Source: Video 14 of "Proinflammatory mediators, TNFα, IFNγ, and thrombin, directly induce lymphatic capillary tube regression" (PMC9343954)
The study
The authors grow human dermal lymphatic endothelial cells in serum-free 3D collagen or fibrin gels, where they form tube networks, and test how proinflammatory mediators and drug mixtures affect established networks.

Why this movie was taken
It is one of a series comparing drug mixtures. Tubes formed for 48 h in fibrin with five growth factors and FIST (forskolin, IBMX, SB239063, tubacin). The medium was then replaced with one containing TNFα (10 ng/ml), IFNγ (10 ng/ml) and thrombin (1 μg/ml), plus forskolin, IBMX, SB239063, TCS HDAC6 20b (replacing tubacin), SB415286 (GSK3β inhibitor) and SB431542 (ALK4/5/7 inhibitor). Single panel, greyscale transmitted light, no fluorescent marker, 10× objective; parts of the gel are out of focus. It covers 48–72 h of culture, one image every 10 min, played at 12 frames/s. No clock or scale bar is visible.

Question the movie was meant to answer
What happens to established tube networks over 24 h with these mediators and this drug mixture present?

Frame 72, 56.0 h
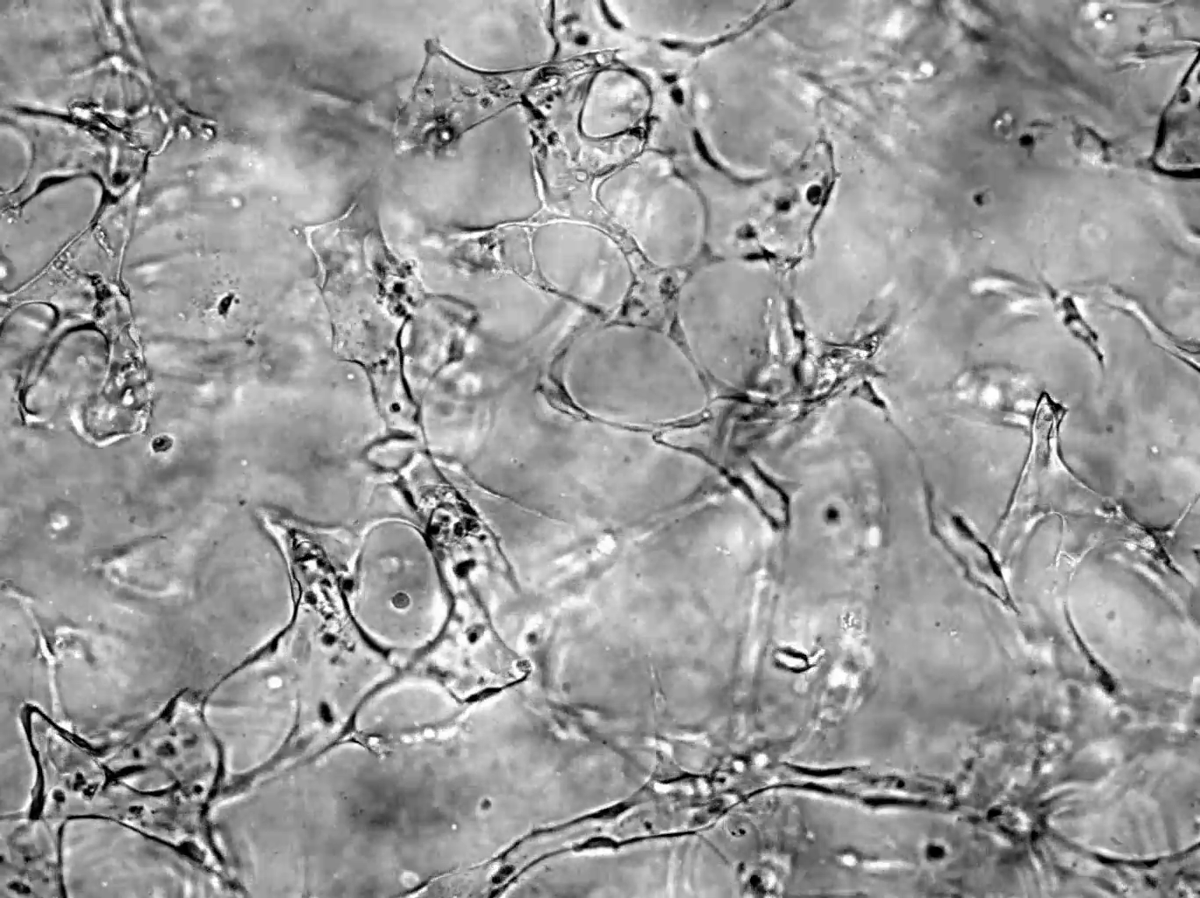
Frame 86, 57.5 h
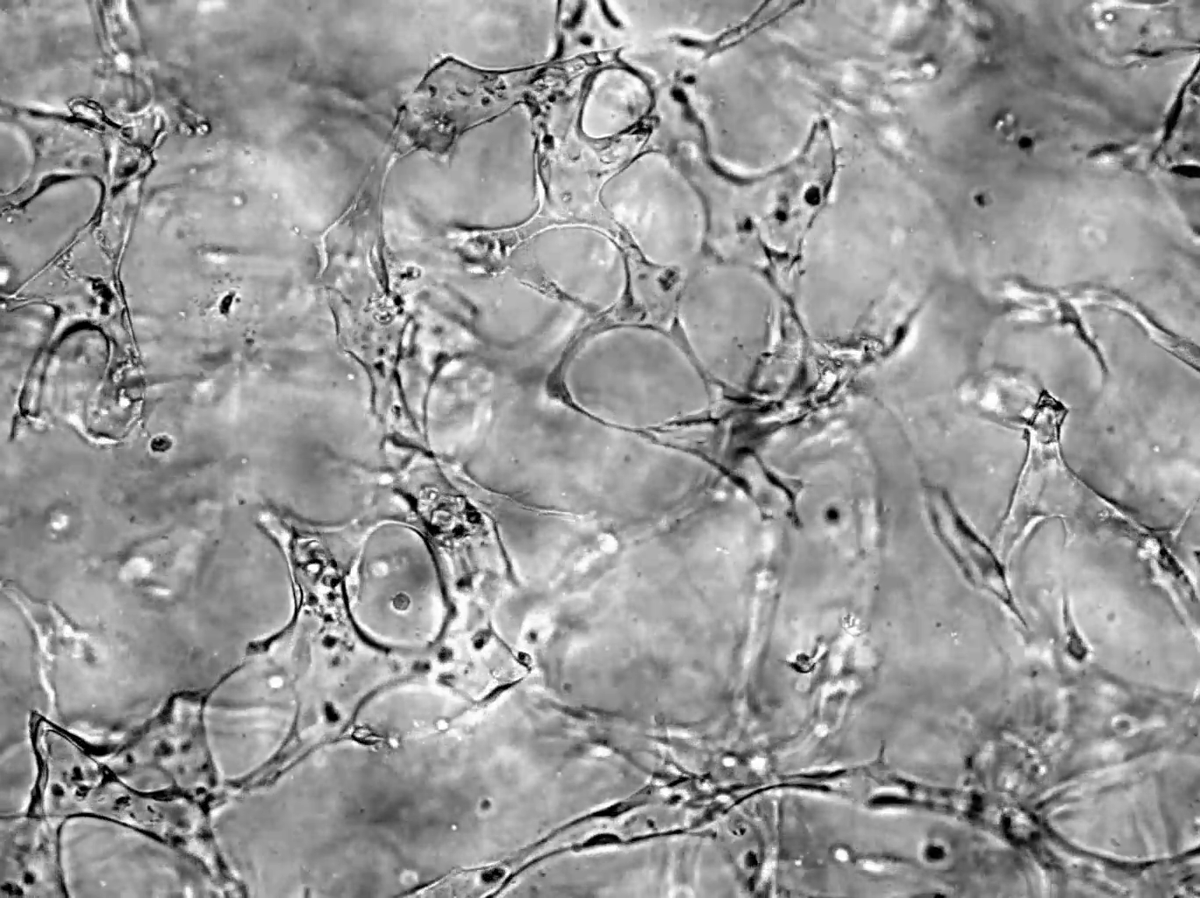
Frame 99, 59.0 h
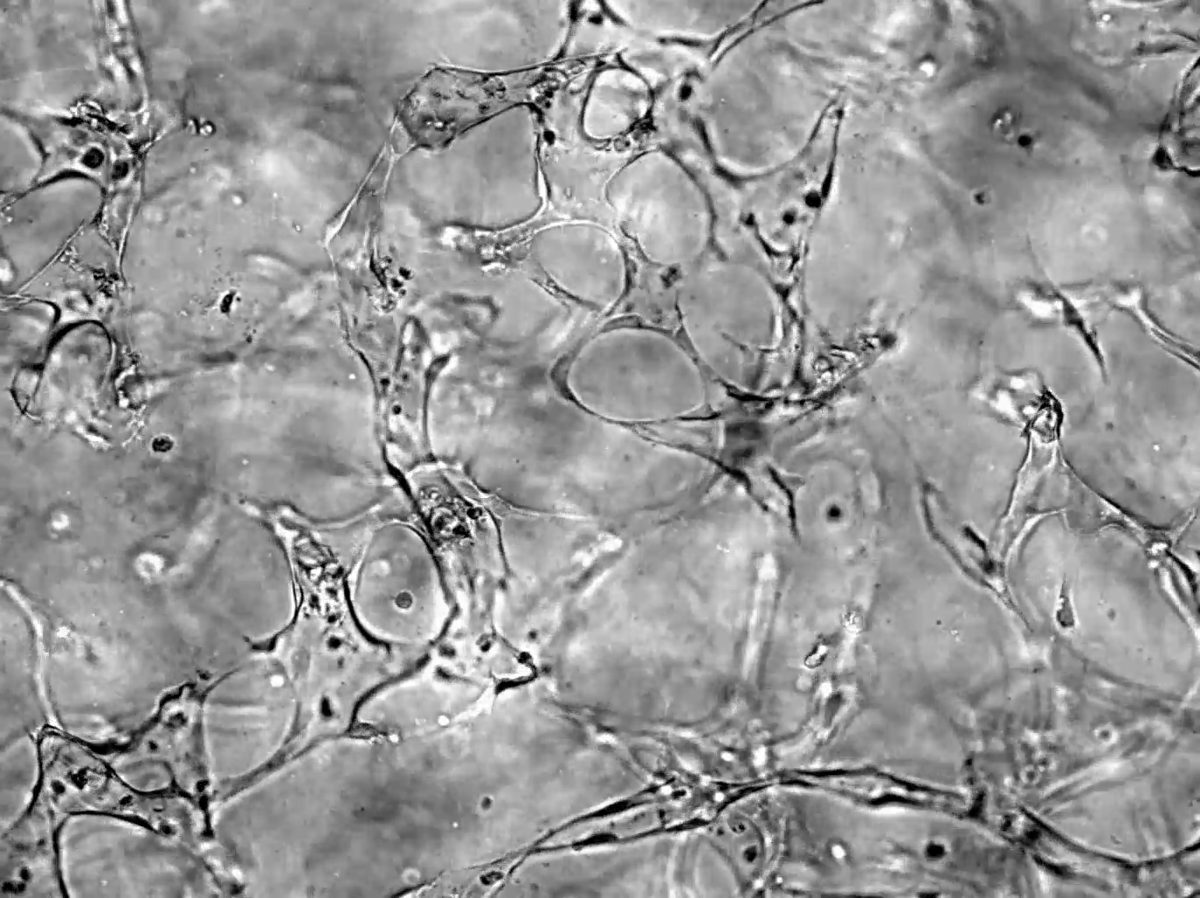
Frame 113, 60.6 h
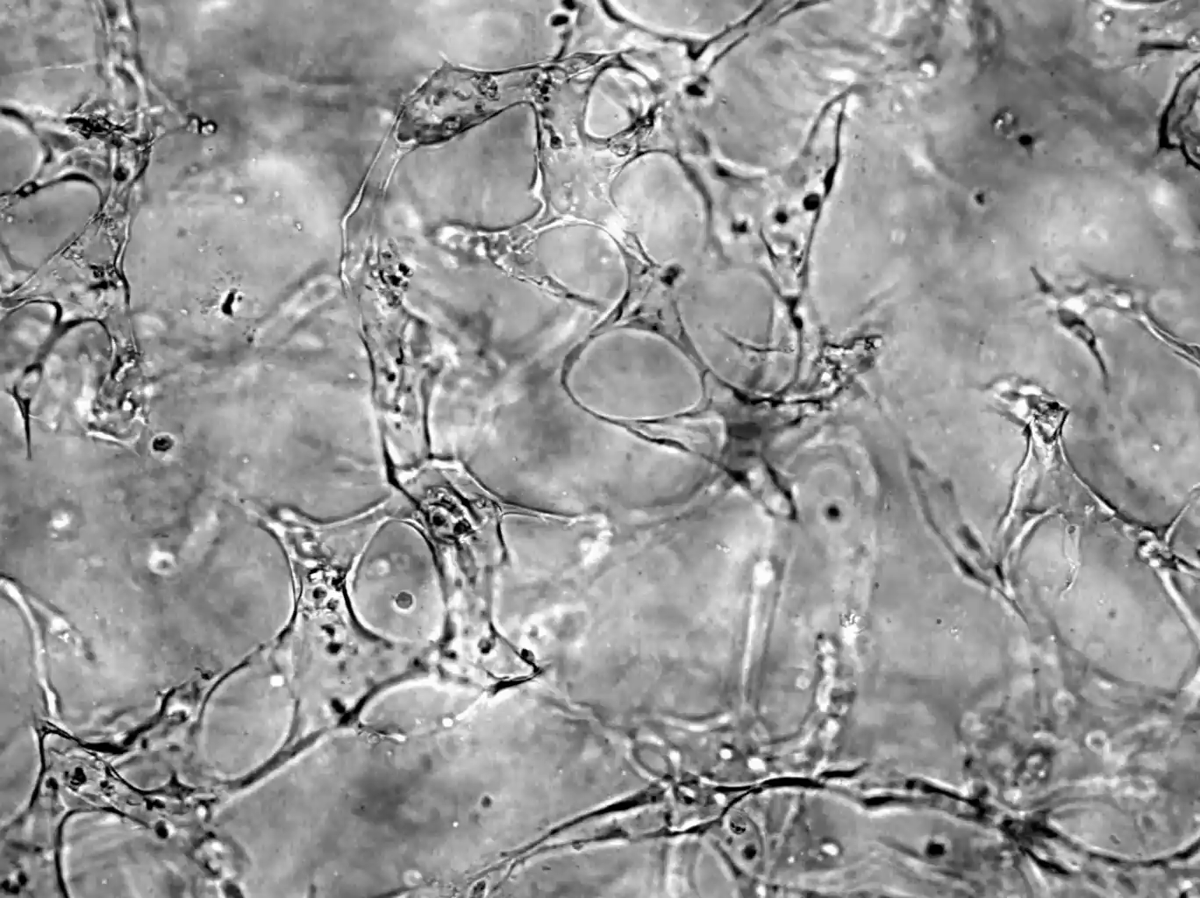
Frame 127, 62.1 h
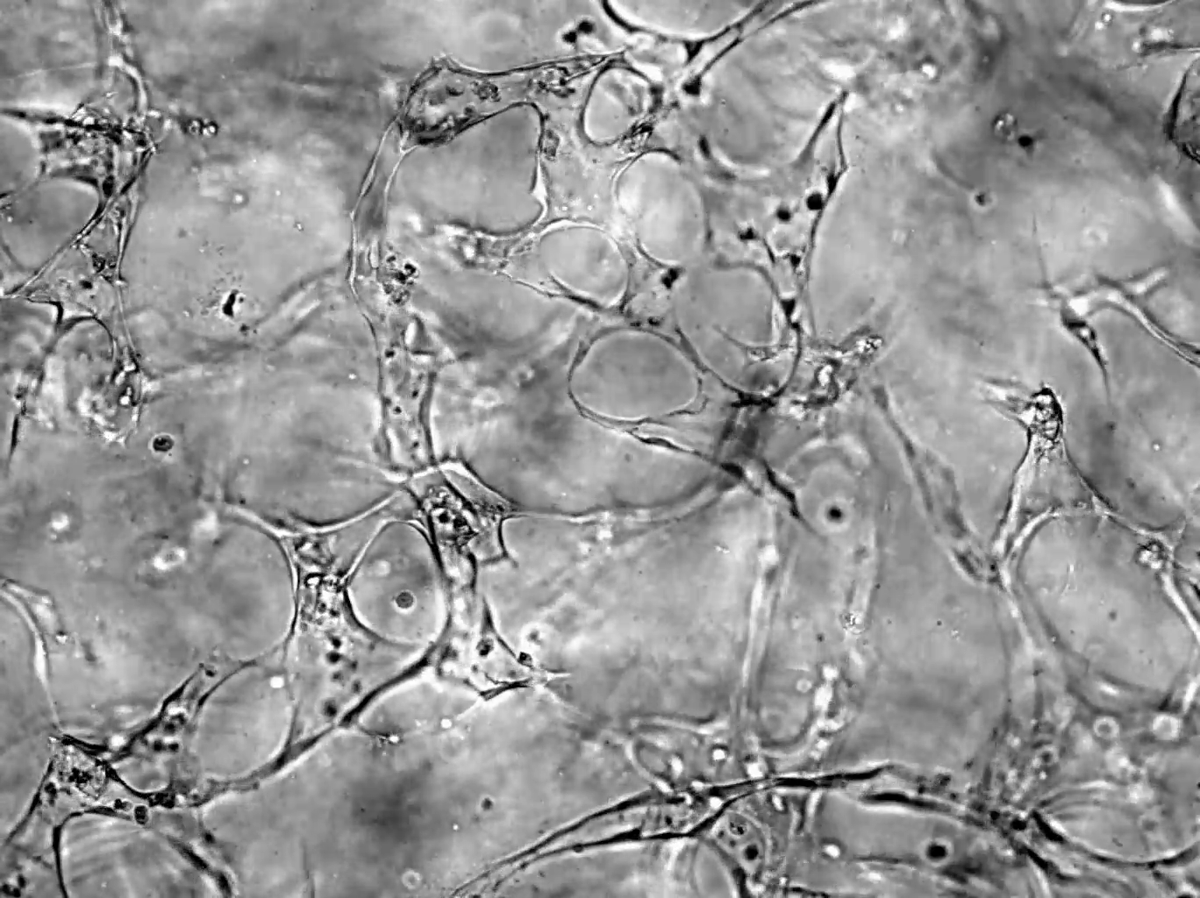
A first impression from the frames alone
A cell leaves one cord, crosses the gel and is lost into another. Seen: a dark cell lifts off the lower wall after about 57 h, crosses the opening as a compact then rod-like body, reaches the upper margin near 60.3 h, and its trailing ribbon fades by 61.7 h with no evident gap or debris. Inference: cells may transfer between established cords without breaking the donor wall, a way to redistribute material that counting branches would miss. Alternatively, it is a separate cell passing over the wall, or a non-endothelial contaminant.

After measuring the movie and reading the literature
A bridging cell appears to join one cord
In one event in one movie, a cell lying along a broken strand between two cords of human lymphatic cells crossed the gap in about four hours and seemed to merge into one cord, with no visible debris; whether it truly joined could not be tested.

What cannot be tested comes first: this is one unlabelled event in one focal plane, so joining, identity and depth are open.

The crossing itself is real. In 1 of 1 event, a dark body near the lower cord moves smoothly from (1090,657) at frame 81 to (1064,592) at frame 105, becomes a flat rod with two granules and reaches the upper margin at about frames 110-115. The kymograph trace is unbroken and drift is below 2 px.

Earlier frames change the meaning. From frame 12 to about 58 a strand joined the two cords along this line. Its top faded to background by frames 55-60, a stub returned at frames 67-76, and the dark body lay at its lower end with a thread pointing up. It then retraced the strand within about 4 px at five heights. This fits the last cell of a bridge being withdrawn better than a wall cell changing cords, at about 65%. That strand and body are one cell is inferred.

Merging with the margin is the weakest step. The gap's ridge signal rose from 1.9 to 6.6 on arrival and granules came to lie on the margin. Against this, the same signal was high in the first 28 frames, dipped again at frames 169-174, and focus shifted 5-10% at arrival. Of four lone rod cells followed by eye, three stayed visible for most of their movies and one faded, so fading alone does not prove joining. The lower wall shows no gap, but it was measured beside the contact site, and lift-off overlaps a focus change.

The full sequence was found in 0 of 5 other movies; one partial analogue occurs in Video 10, without inflammatory mediators. Sampling was coarse. Nothing links the event to the drugs.

The source paper reports tube area and endpoint fields; Figure 6 was opened, and the text and supplement passages read show no such event. The nearest known result, opened, is zebrafish vein pruning, where the last bridging cell shrinks one contact to a thread and merges into the opposing branch (PMC4401649); mouse and fish vessels behave alike (PMC4401640). Left as new are the setting, lymphatic cells in gel without flow, and a possible change of side. Counting branches would register the loss of this bridge, though not where its cell went.

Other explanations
1. Independent motile cell crawling along or across the strand and flattening or leaving focus: about 15%. For: lone rods of similar look in Videos 10, 13 and 15; 1 of 4 followed faded (Video 13, gone by f180); focus not constant. Against: long tether in line with the old strand, path match.

2. True wall cell transferred between two established cords with the donor intact (first reader): about 12%. For: no visible gap in the lower wall. Against: a strand already spanned the opening and the body lay at its lower end. The contact site itself was not measured and the wall appears at another depth.

3. Death and dissolution: about 3%. For: trailing thread fades. Against: no blebs or fragments; Video 11 shows what debris looks like.

4. Contaminant such as a leukocyte: about 3%. For: compact at f102, no marker. Against: LEC culture by the Methods, long tether.

5. Focus, drift or re-timing artefact for the whole event: about 2%. For: focus shift during lift-off. Against: continuous track, drift below 2 px.

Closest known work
PMC4401649 (Lenard 2015; opened, passages), nearest: in zebrafish subintestinal vein pruning a branch is reduced to one bridging cell; one contact shrinks to a cytoplasmic extension as the body moves into the opposing branch, then the last contact resolves, without cell death seen. Same: a single cell on a bridge line, thread, apparent merging on one side, no debris. Different: blood endothelium in vivo with flow and junction labels; 57 pruning events there, 1 unlabelled event here in lymphatic cells in fibrin without flow. Left as new: only the setting, and a possible change of side.

PMC4401640 (Franco 2015; opened, passages): cells leave regressing segments and integrate in neighbouring vessels in mouse and zebrafish.

PMC6594931 (not opened, search abstract): endothelial U-turns and cell mixing in sprouts.

PMC9343954 (source, opened): same assay, no single-cell analysis.

No report in lymphatic cells in gel was found (titles and abstracts only).

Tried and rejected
Segmentation against a late background merged the cell with the moving lower wall until about f88; those centroids were not used. A ridge script failed (images only) and was rerun. Drift and duplicate frames do not explain the event; focus change contributes to the look of the lift-off and is not fully excluded at arrival. Death is unlikely against Video 11 debris. A link to the drugs or mediators is unsupported: one event, and a partial analogue in the mediator-free control. A systematic count of bridge losses per movie was not made.

